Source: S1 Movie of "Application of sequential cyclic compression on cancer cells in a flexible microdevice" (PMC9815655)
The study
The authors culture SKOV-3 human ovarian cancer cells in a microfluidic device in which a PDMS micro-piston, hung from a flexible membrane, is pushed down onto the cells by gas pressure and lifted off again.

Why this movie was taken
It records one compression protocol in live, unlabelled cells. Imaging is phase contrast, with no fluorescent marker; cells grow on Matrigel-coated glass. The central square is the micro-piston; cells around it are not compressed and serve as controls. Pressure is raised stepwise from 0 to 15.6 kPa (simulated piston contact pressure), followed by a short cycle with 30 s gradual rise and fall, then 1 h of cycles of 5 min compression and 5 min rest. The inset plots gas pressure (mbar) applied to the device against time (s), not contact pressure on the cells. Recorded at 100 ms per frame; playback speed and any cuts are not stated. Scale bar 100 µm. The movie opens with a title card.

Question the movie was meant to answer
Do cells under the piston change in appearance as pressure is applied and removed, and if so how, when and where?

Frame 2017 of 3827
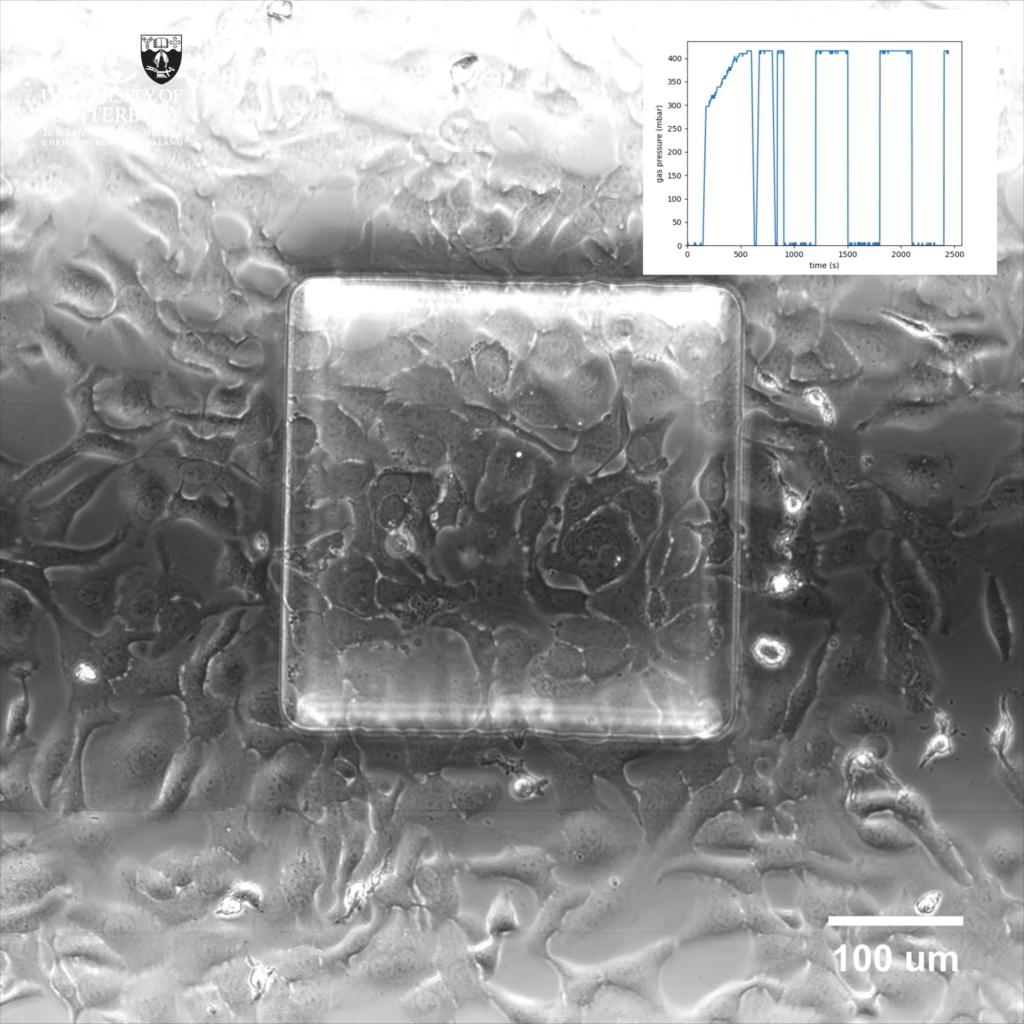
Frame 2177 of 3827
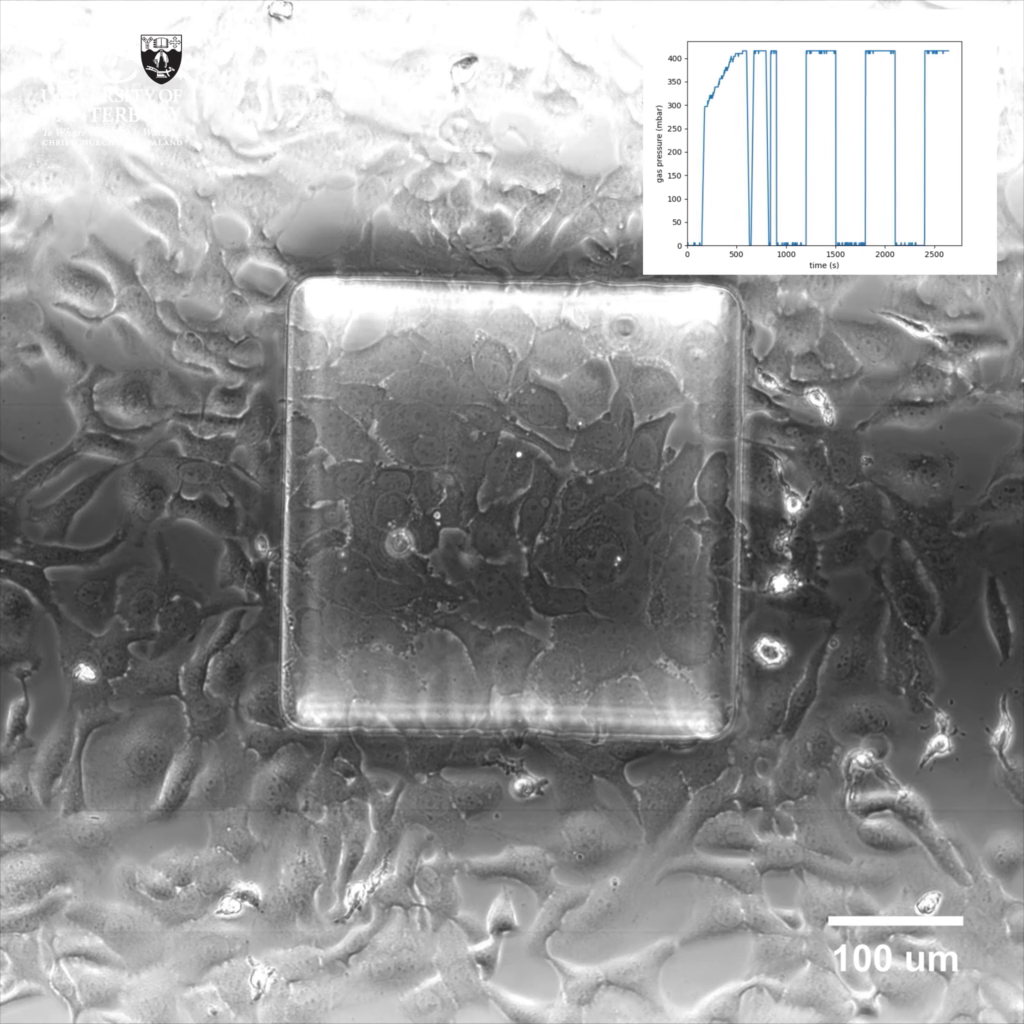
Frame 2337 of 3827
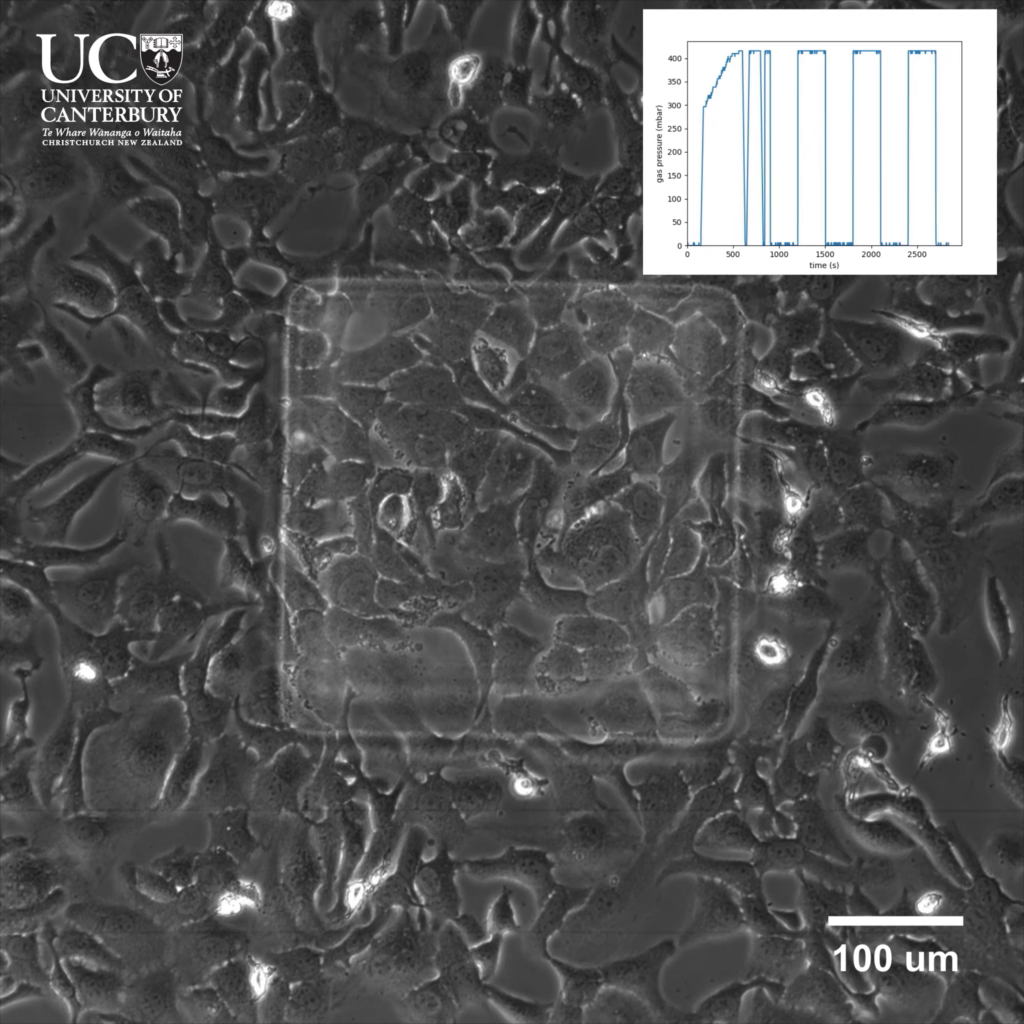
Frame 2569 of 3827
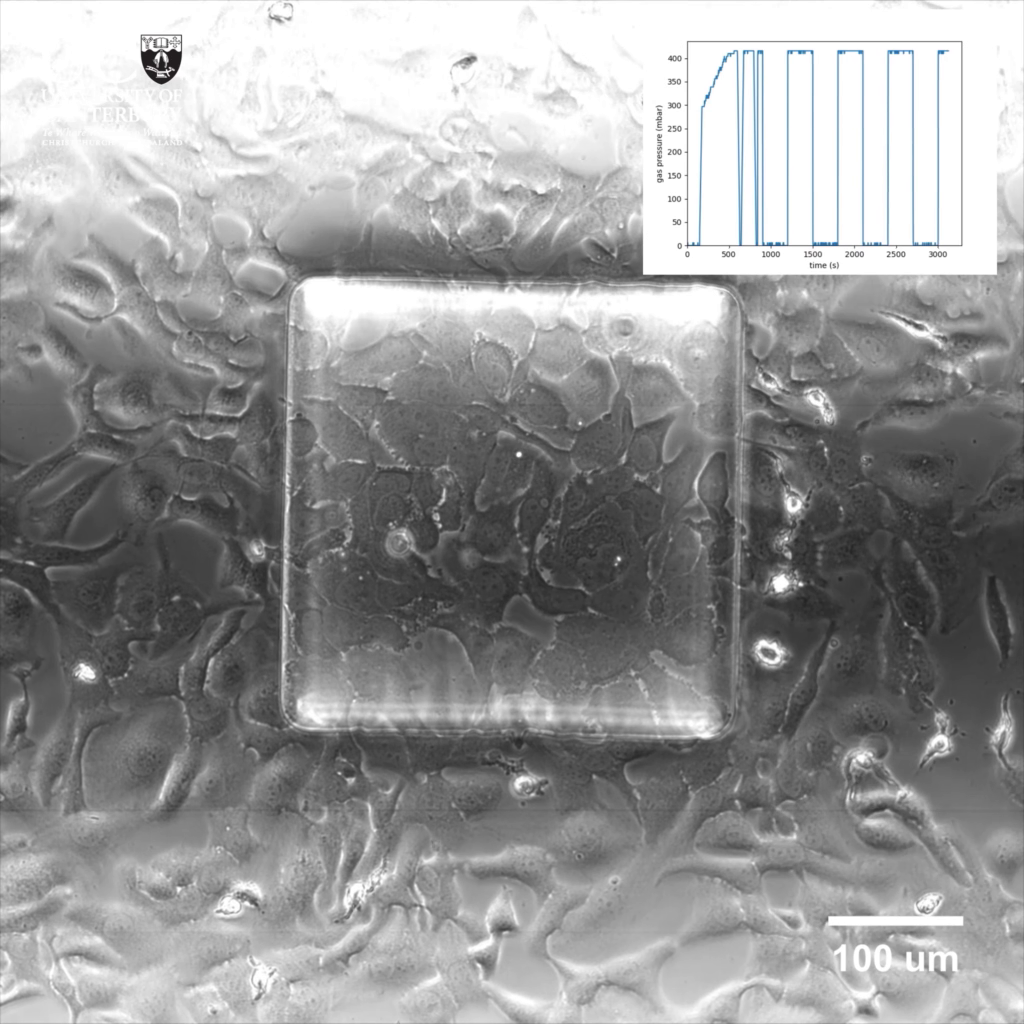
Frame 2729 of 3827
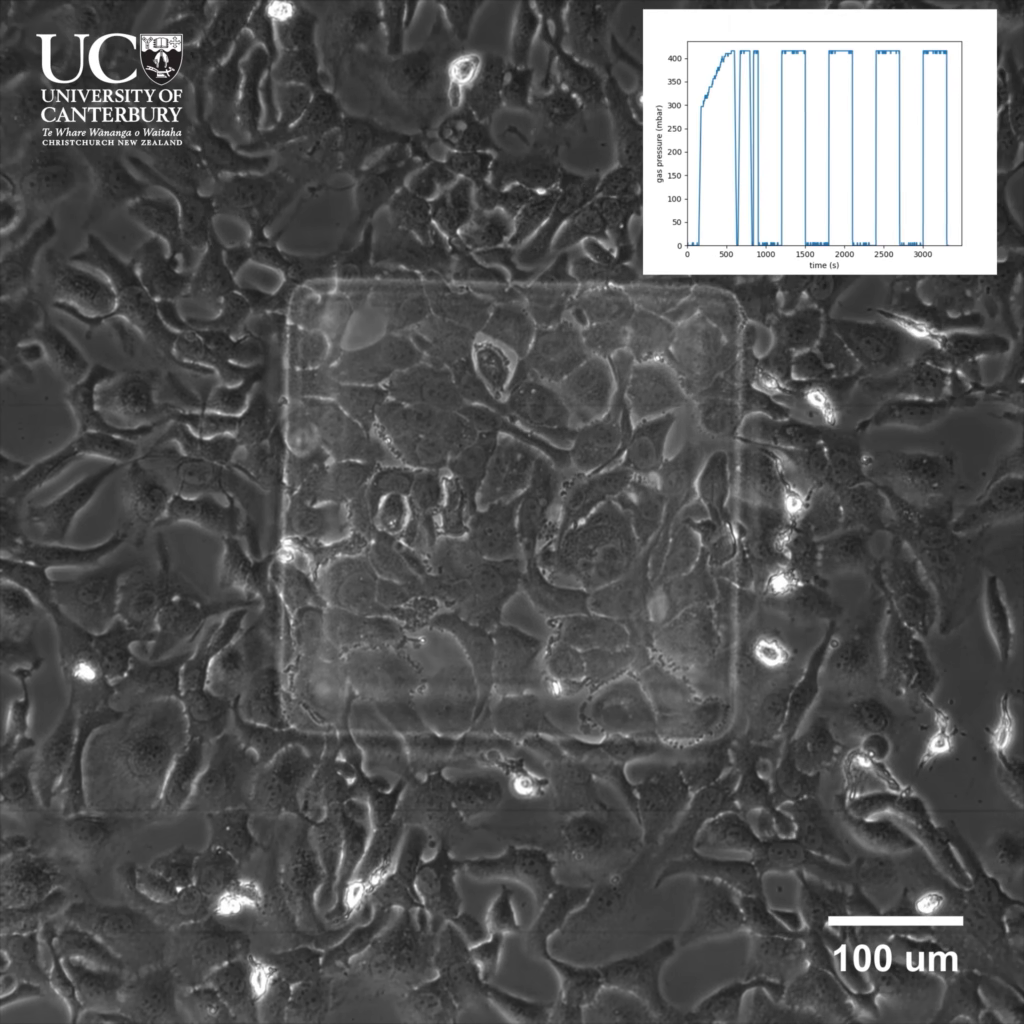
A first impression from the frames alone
A smooth pocket grows a new shape with each hold: lobe, stalked head, nearly pinched-off sphere, then streak. The frames show a smooth pale pocket with a rounded lobe in the third hold (frame 2177). In the fifth hold it is a round head on a stalk (3049-3060), later nearly pinched off (3169). A sphere is already present early in the sixth hold (3497-3529) and is drawn into a streak by 3606. The body is indistinct at rest, yet each later hold starts from a more advanced shape, so the site seems to keep a memory of earlier loads. By inference it is either a pressure-driven bleb from the neighbour or pressurised fluid squeezed through a weak seam between cells. In stretched epithelia, trapped fluid is known to open cracks hydraulically, and a compressive version would be interesting. Oval-cell collapse looks repeatable, so this points to local fatigue rather than general softening.

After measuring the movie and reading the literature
A pocket between pressed cells balloons irregularly
Under a soft piston, one clear pocket between ovarian cancer cells pushed out a new round lobe in 2 of 6 five-minute presses and was already lobed at the start of a third, but the shapes did not advance step by step with each press, and what the pocket contains is untested.

What cannot be tested comes first: without a membrane or fluid dye, this film cannot say whether the pocket holds medium or cytoplasm, and the only other movie has no time course. Everything below is one site.

The shapes the first reader saw are real. A smooth pocket below a granular cell becomes a lobe, a stalked head, a nearly pinched sphere and a streak. Registration is stable to 0.3 px and the piston dust spot stays fixed.

The claimed progression is not upheld. Measured at equal delays in six five-minute holds, the pocket's front only retreats in holds one, two and four. In hold three it advances 12.5 um in about 53 s, forming the widest lobe, about 19 um, then backs off; frame 2177 shows its remnant. In hold five it advances 12 um and keeps a 12-13 um head. Hold six begins with a head and ends as a streak. So a new lobe forms in 2 of 6 holds, and shape is carried over clearly in one step, five to six.

At the head's column, the neighbour's resting border lies within 1 px of the loaded border at the start of 4 of 6 holds. The starting shape is thus largely a resting outline. It does not predict the outcome: holds four and five both start flat, and only five forms a lobe.

I favour, at about even odds, medium moved about in a gap as flattened cells spread. At rest the pocket is mostly paler than nucleated neighbours and near one featureless gap. A bead in the next seam rounds up in 4 of 6 holds, from the first. Fixed cells after this protocol have actin-free holes under the piston. Against it, under load the pocket is brighter than the gaps at its edge and no different from cells at its centre; a second gap is brighter at rest; the bead fails to round in holds five and six; and bright round spots do not increase during holds. A bleb, about 35%, fits the fast rise and slow decline of hold three, and strong compression is known to cause blebs. Fixed rods in the pocket leave a thin cell sheet possible.

The paper reports slow 'membrane bulges' that recover at rest and suggests a role for cycle number; reviewers noted bulges were not measured. Neither its text nor the figures I opened describe this site. What remains new is a description of one irregular pocket, with cause unknown. The memory and fatigue claims are not supported.

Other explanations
1. Pressure-driven bleb or lobe of a bordering cell (about 35%). For: H3 advances 12.5 um in about 53 s then backs off over about 3.5 min; smooth round rim; under-load pocket centre overlaps cell brightness; a PDMS press induces blebs when it deforms the nucleus (PMC9016622). Against: paler than neighbours at rest, and a detached remnant late in H6. Test needed: dyes; cannot be run.
2. Local seam fatigue or progressive hydraulic cracking (about 5%). For: H5 to H6 carry-over, 1 of 5 hold-to-hold steps. Against: sequence none, none, large, none, kept, shrinking.
3. Ordinary crawling of the neighbour during the hour, with load only revealing it (about 10% as sole cause; likely contributes). For: its outline differs between rests. Against: crawling alone does not explain a 12.5 um advance and retreat within one hold. No unloaded time course of this site exists to separate them.
4. Piston print, drift or focus (under 2%): registration 0.3 px, fixed dust spot, change at constant pressure.

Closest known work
Nearest opened: PMC9016622 (passages). Same: PDMS pillar on live cancer cells; strong compression induces blebs. Differs: single MDA-MB-231 cells, no pocket between cells, no six-hold shape series. Left as new here: only the description of one pocket that made a new lobe in 2 of 6 holds.
PMC9815655 (source, opened): same movie, slow bulges and recovery in general; this site is not described.
PMC10656516 (opened passages): hydraulic blisters between adhered vesicles that bud to spheres over several to tens of minutes; osmotic, lipid vesicles.
PMC5532237 (opened passages): blebs prefer concave membrane in Dictyostelium; relevant only if this is a bleb.
PMC11751512 (opened passages): same group and cells, non-contact; no bulge or bleb text matched.
PMC8445475 (not opened; abstract): hydro-osmotic coarsening of lumens.
Casares 2015, hydraulic fracture in stretched epithelia: seen only as a citation, not read.

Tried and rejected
Corrections to my first version: the polygon values at frames 1989 and 2052 were taken before that gap had opened and are dropped; 'border changes steadily' and 'border decides the outcome' are withdrawn; general beading of seams is withdrawn.
Automatic head/neck segmentation merged pocket and beads; I used the apex on a fixed column with row edges checked against overlays. Raw brightness does not decide fluid or cytoplasm because rim and shade-off dominate. Particle motion as a fluid test was inconclusive. Drift, repeated frames and piston print were rejected. S2 Movie cannot test the time course. Other lobes were searched only by eye in the central piston area in H3 and H5; the spot count was automatic in all six holds.

